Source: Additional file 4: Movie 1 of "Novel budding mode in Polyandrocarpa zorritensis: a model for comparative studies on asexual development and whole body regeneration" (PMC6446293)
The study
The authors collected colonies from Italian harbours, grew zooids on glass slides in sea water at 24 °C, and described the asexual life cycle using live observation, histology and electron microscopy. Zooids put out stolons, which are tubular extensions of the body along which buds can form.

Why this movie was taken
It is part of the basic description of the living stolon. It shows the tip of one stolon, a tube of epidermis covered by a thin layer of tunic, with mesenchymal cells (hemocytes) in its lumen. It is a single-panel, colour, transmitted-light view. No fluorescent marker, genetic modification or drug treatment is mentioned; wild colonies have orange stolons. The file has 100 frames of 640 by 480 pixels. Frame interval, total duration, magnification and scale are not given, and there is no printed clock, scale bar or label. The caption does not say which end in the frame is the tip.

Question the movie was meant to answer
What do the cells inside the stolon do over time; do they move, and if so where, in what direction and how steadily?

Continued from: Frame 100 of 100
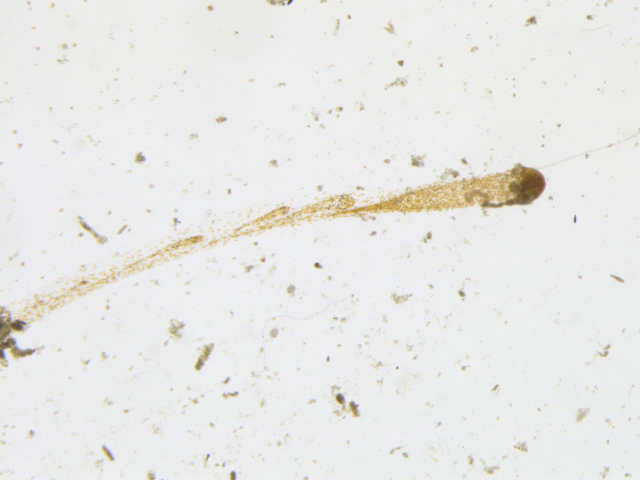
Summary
The stolon is a blind epidermal tube in thin tunic, with hemocytes in a lumen presumably open to the zooid. Over the movie it slowly narrows, quickly reopens, stays wide, and narrows again, while the tip does not advance. A minority of free cells moves along the lumen in step with this cycle.

The wide region behind the tip starts narrowing almost at once, then the middle stretch follows. By about frame 36 the wide region has lost about 23% of its width. From frame 41 the tube reopens from the zooid side, and the front reaches the cap by about 47 to 50. It is nearly full by 52 and widest at about 60 to 70. Narrowing then returns, again from the tip side, and matches the first minimum by frame 100.

Hemolymph leaving and re-entering the lumen explains both the width and the cell drift. Heartbeat reversal (in Corella every few minutes, PMC5160921) and slow contraction of the stolon wall (as in Botryllus ampullae, about 0.01 Hz, PMC9720745) are both plausible drivers. No heart is visible, and frames cannot be converted to time.

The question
Yes, some cells move, and their direction reverses. During the first narrowing the pigmented clumps and flecks that can be followed go toward the zooid (frames 1 to 17, and a clump at 29 to 40). Late in filling they go toward the tip, slowing to a stop (54 to 65). At about 65 to 67 they turn, and they drift toward the zooid again as the tube drains (67 to 100). Speeds vary from almost nothing to about a third of a tube width per frame, so movement is unsteady.

Most pigmented flecks do not travel along the tube. They shift sideways with the wall and return to the same places in the two condensed states, so they are in the wall or lodged against it. Cell direction during the fast reopening (41 to 50) could not be separated from wall motion. Paler hemocytes are not resolved, and nothing visibly piles up at the tip.

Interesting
1. Narrowing takes about 35 frames and reopening about 12. It could mean slow drainage and fast pumping, or slow contraction and quick relaxation. I am confident of the asymmetry, seen fully once, but not of its cause. Filming the zooid's heart and stolon together, then ligating the stolon, would test it.

2. Narrowing begins near the tip and spreads zooidward, while reopening begins near the zooid and spreads tipward. The blind end is still at its narrowest, and the cap retracts by a trace, when the base is already refilling. The order of reopening is fairly certain; the order of narrowing was seen twice but is gradual. Pressure lag along a soft tube or a wall wave would explain it. Labelling muscle-like proteins in the epidermis would help.

3. Condensation recurs at the same sites: several dense clusters with tails toward the zooid, and an oblique wedge behind the wide region. These may be fixed folds, attachment points or, very speculatively, future budding sites. Recurrence is certain; meaning is not. Serial sections and following the same sites for days would test this.

